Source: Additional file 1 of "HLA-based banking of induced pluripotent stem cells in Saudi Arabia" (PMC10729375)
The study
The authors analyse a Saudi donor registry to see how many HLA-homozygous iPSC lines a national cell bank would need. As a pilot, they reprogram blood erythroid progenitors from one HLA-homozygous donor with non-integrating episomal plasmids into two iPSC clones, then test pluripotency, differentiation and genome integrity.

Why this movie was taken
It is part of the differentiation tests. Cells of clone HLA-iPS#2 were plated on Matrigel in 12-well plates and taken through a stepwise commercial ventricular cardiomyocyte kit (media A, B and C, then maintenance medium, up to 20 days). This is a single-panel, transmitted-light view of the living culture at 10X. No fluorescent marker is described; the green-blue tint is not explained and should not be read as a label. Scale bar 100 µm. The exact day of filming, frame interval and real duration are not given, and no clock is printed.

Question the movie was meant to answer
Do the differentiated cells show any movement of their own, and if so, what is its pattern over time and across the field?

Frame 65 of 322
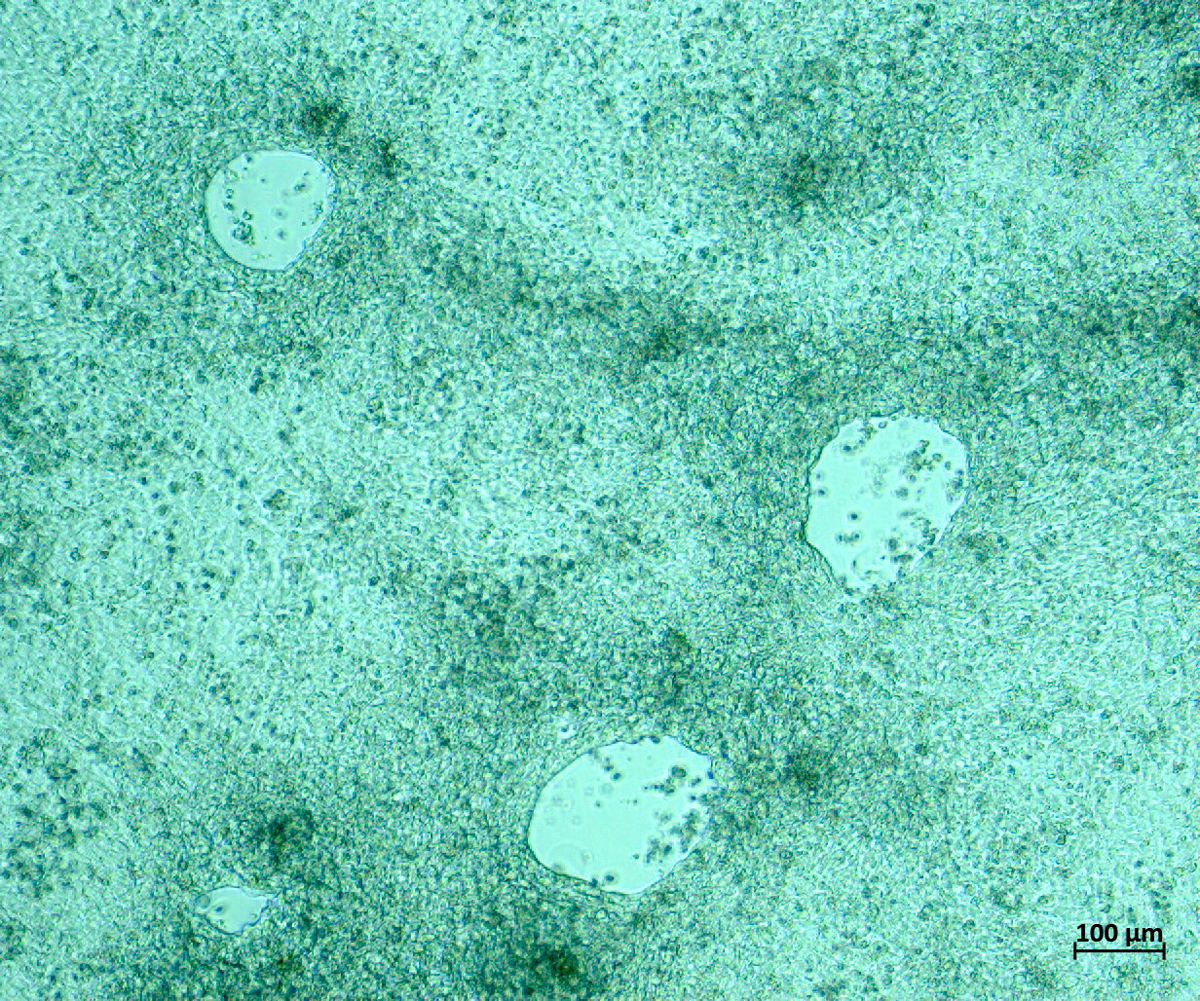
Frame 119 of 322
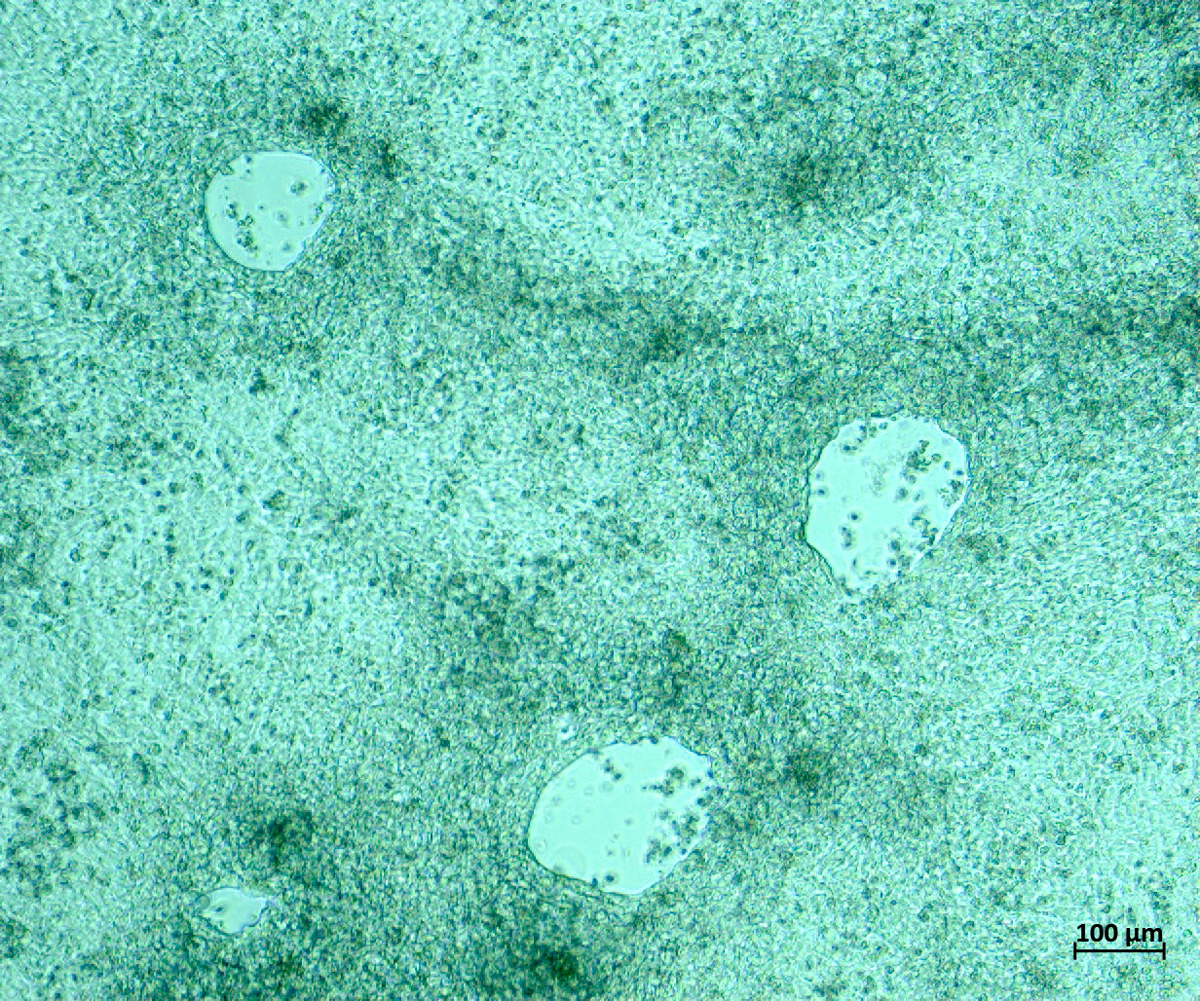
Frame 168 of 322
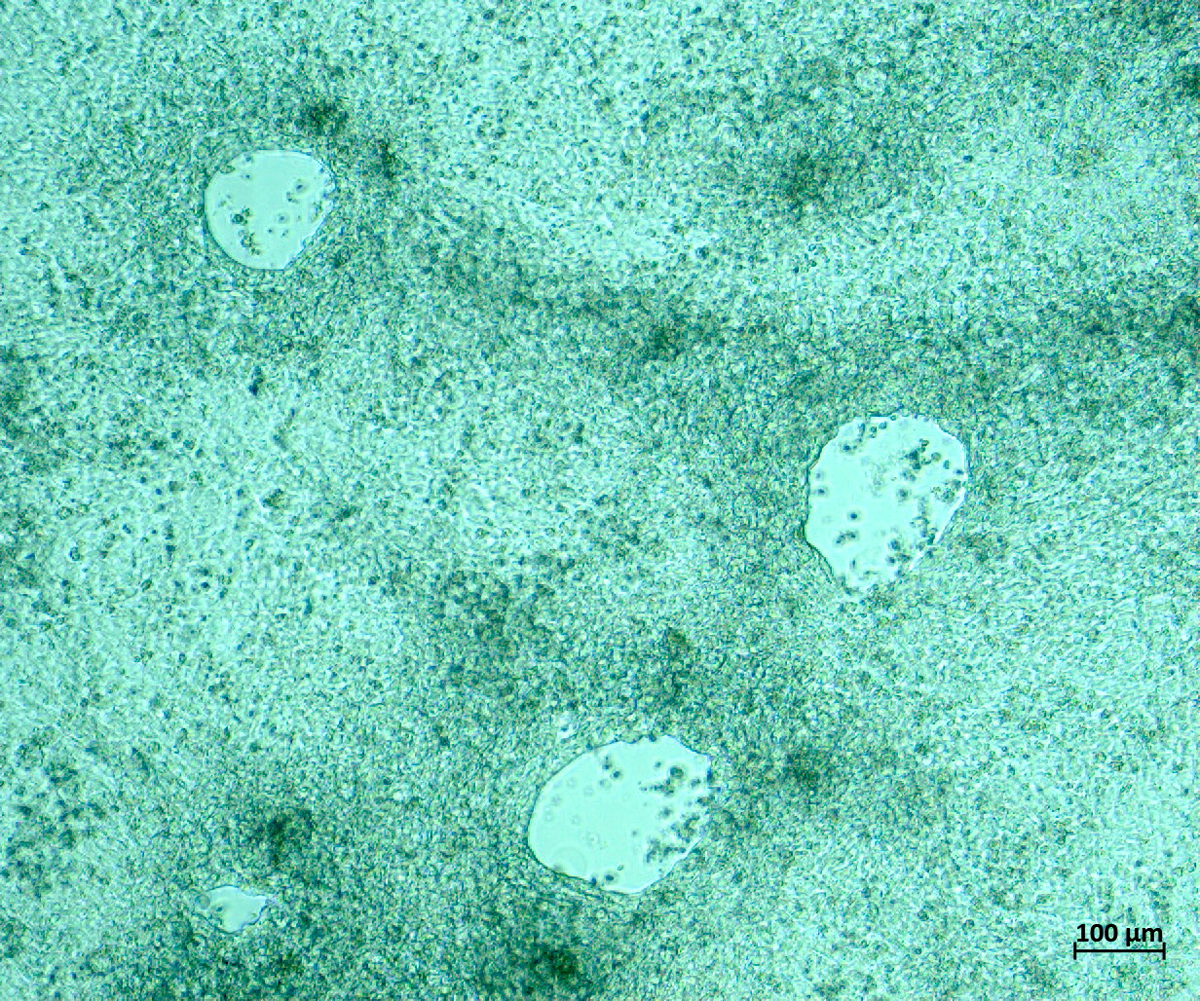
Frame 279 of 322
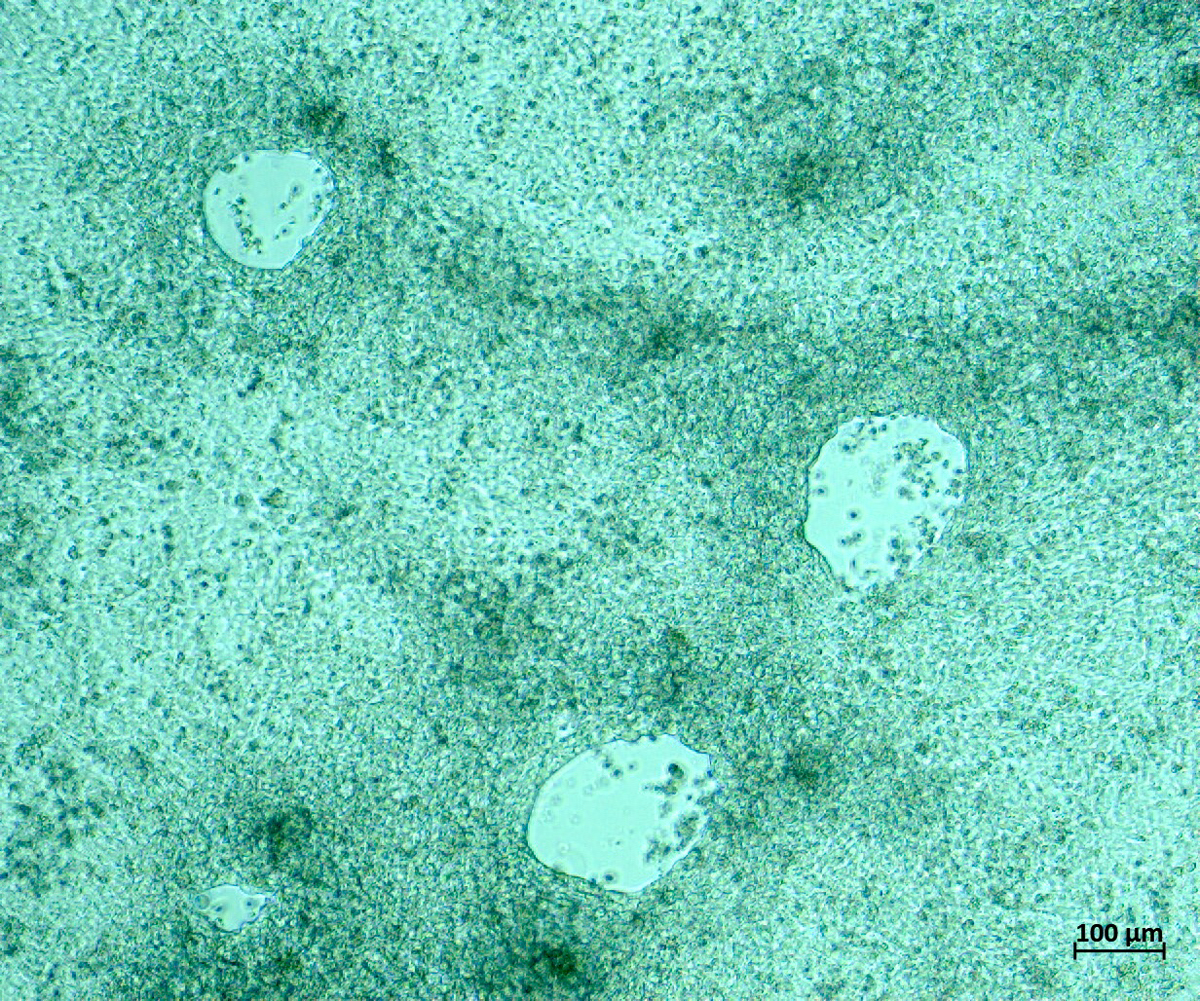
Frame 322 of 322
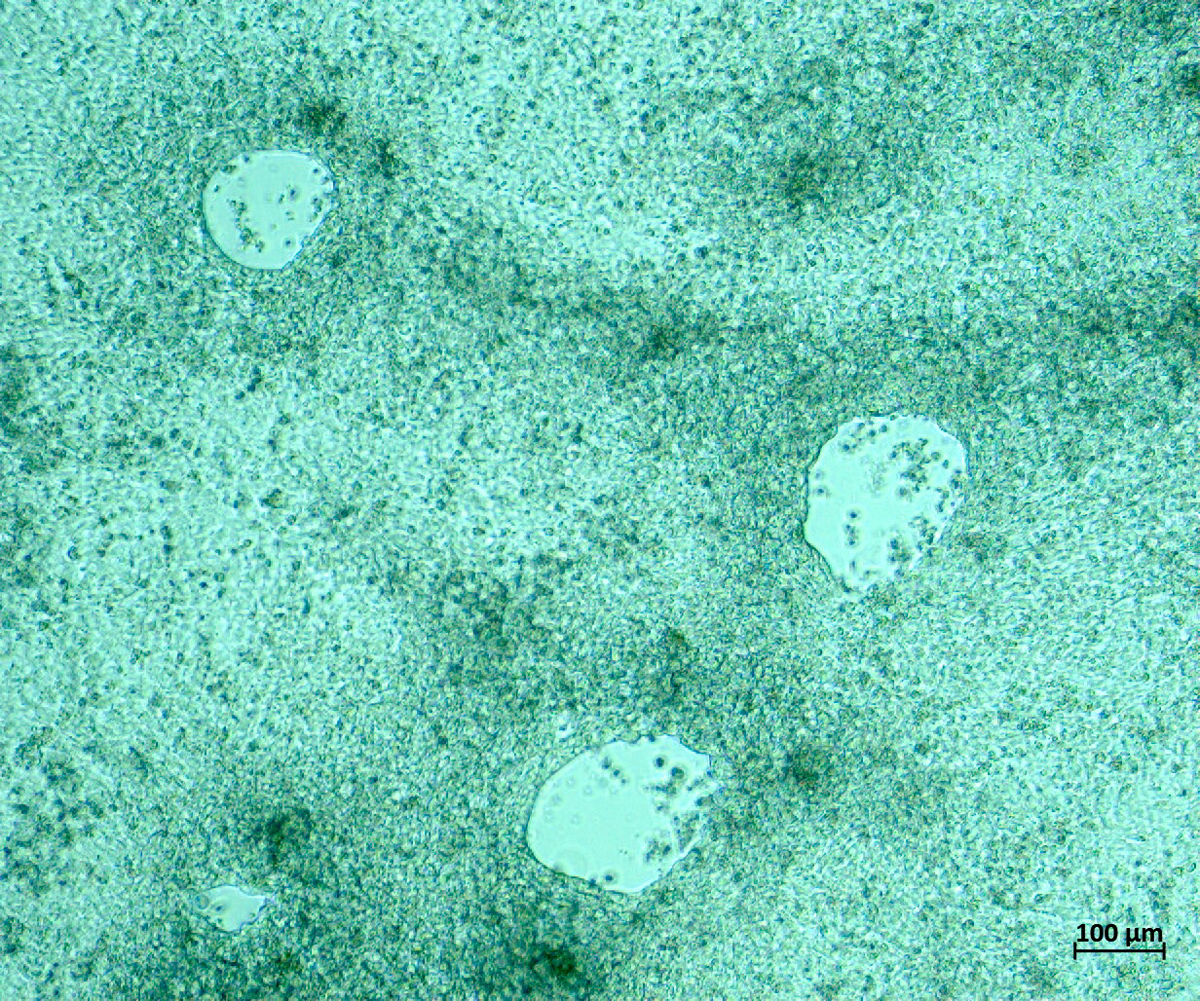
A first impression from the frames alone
Beat interval lengthens in a step near frame 180. Seen: the kymograph stripes are more closely spaced in the first half than in the second. The notes measured about 7.7 frames per beat shortly before and about 8.65 after, with stroke size and duration unchanged. Inference: a lengthened pause with an unchanged stroke points to altered pacemaking, such as a switch of the leading pacemaker site, rather than weakening or slower shortening. A step is less expected from gradual cooling or pH drift. The frames do not show the cause. No real timestamps are given, so dropped or resampled frames remain a caution.

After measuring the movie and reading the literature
Heart-cell sheet abruptly slows to a steadier rhythm
In one movie, a sheet of stem-cell-derived heart cells beat with a slowly wandering rhythm and then, within one beat, changed to a slower and steadier one, resting longer between contractions that kept nearly the same shape.

What could not be tested comes first. The movie has no timestamps, temperature record or electrical signal, and there is no second movie. The one test of a pacemaker move that the pixels allow found no change. The cause is therefore inferred, from one event.

The event itself is clear. Motion was tracked across the sheet and 39 beats were timed to a fraction of a frame. The last four intervals before the change are 7.94, 7.80, 7.65 and 7.75 frames; the next is 8.94. All 16 later intervals exceed the longest of the 22 earlier ones, and the jump is four times the next largest change. The first reader's picture needs one correction: the early rhythm was not a steady 7.7 but drifted between 7.5 and 8.3. The sheet passed from a wandering, faster rhythm to a slower and steadier one.

Could the recording be at fault? A change of frame rate should rescale the contraction by about 12%. Across the step it does not: its time-scale is 1.025 before and 1.041 after, and its shape correlates at 0.9992. Some results lean the other way. Contractions lengthen by about 7% over the movie, the first five beats happen to match a frame-rate explanation, and only 16 of 22 early beats are individually closer to constant duration. But stroke length does not follow the interval before the step (r = 0.05), and nothing breaks at the step.

A still frame lost in each early pause was also tested, using the slow relaxation after each beat as a clock. All 39 early rest pairs fit one frame rather than two, and deliberate skips were recognised in 17 of 17 early cases. The final part of each pause, up to one frame, remains untested in half of the pauses.

So the pause lengthened and the contraction did not. This favours altered beat initiation over slower or weaker shortening. A move of the leading site within this field is not supported: motion reaches the bottom 0.177±0.021 frame after the top before the step, and 0.179±0.023 after it. A switch between distant sites on the same side, or one site changing its mode, would look alike here. Motion onset is only a proxy for activation.

The paper shows the movie as synchronous beating and reports no rhythm in the passages, or in the figure on these cells, that I examined. In similar stem-cell sheets the pacemaker region moved in 21 of 30 recordings, so unstable pacemaking is expected. What is left is one well-timed example of a known kind.

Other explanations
1) Frame-rate change at the step (about 2%). For: no timestamps; the first five beats' stroke scale happens to match it. Against: no break in stroke scale or relaxation at the step.
2) One frame lost in every early pause (about 2%). For: the jump is near one frame. Against: 39 of 39 pairs, with a working positive control. Gap: the end of each pause is untested; testing reaches within 0.5 frame of motion onset in 11 of 22 pauses and within 1 frame in 22 of 22.
3) Drift in temperature or pH alone (about 6%). For: slow 7% stroke lengthening. Against: one-beat onset and two-way wander beforehand. It could be the trigger.
4) Leading site moved within or across this field (about 5%). Against: onset delay top-to-bottom 0.177±0.021 frame before, 0.179±0.023 after; left-right -0.056±0.011 and -0.069±0.015; tile shifts SD 0.006. The first onset map showed a small ordered difference, top earlier and bottom later by up to 0.03 frame (SD 0.017); it was within bootstrap error. Motion onset is mechanically coupled and is only a proxy for activation.
5) Ordinary beat-rate variability. One transition cannot show this is a separate process; published cultures commonly fluctuate.
6) Disturbance of the dish or stimulus at that moment: not recorded, cannot be excluded; no brightness step or image jump is seen.

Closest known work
NEAREST: PMC8920264 (opened). In 2D stem-cell-derived cardiomyocyte monolayers on electrode arrays, the pacemaker region moved at least twice in 21 of 30 recordings, sometimes within one to two beats. Same: abrupt unprompted change of pacemaking in such sheets. Differs: site measured electrically; the passages I read do not tie a translocation to a stepped interval. Left as new here: only the interval record itself, a one-beat change from wandering to steady with stroke and onset direction unchanged, n = 1.
PMC9541716 (opened): murine ventricular sheets; fluctuating intervals and abrupt switches of origin from the edge.
PMC9135279 (opened): software for such translocations and intervals.
PMC4452796 (opened): neonatal rat sheets; instability of spontaneous period depends on substrate, partly by video.
PMC9299844 (opened): hiPSC sheets on rigid plastic contract in several phases, as here.
Openings only: PMC5106508, PMC6773847, PMC8178324, PMC5684290, PMC10098744.

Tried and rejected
Duplicate frames: none exact. Wander as a sampling illusion: rejected (cumulative 2.7 frames; synthetic constant rhythm recovers flat). Frame-rate change at the step: rejected, with the first-five-beat coincidence noted. Exposure change: no difference in blur by phase. Lost frames: rejected with positive control, except the last part of each pause. Change of onset direction: none beyond error. First tracking clipped on the left half; spatial tests used wider tracking. Could not be run: original timestamps, temperature log, voltage or calcium mapping, second movie.

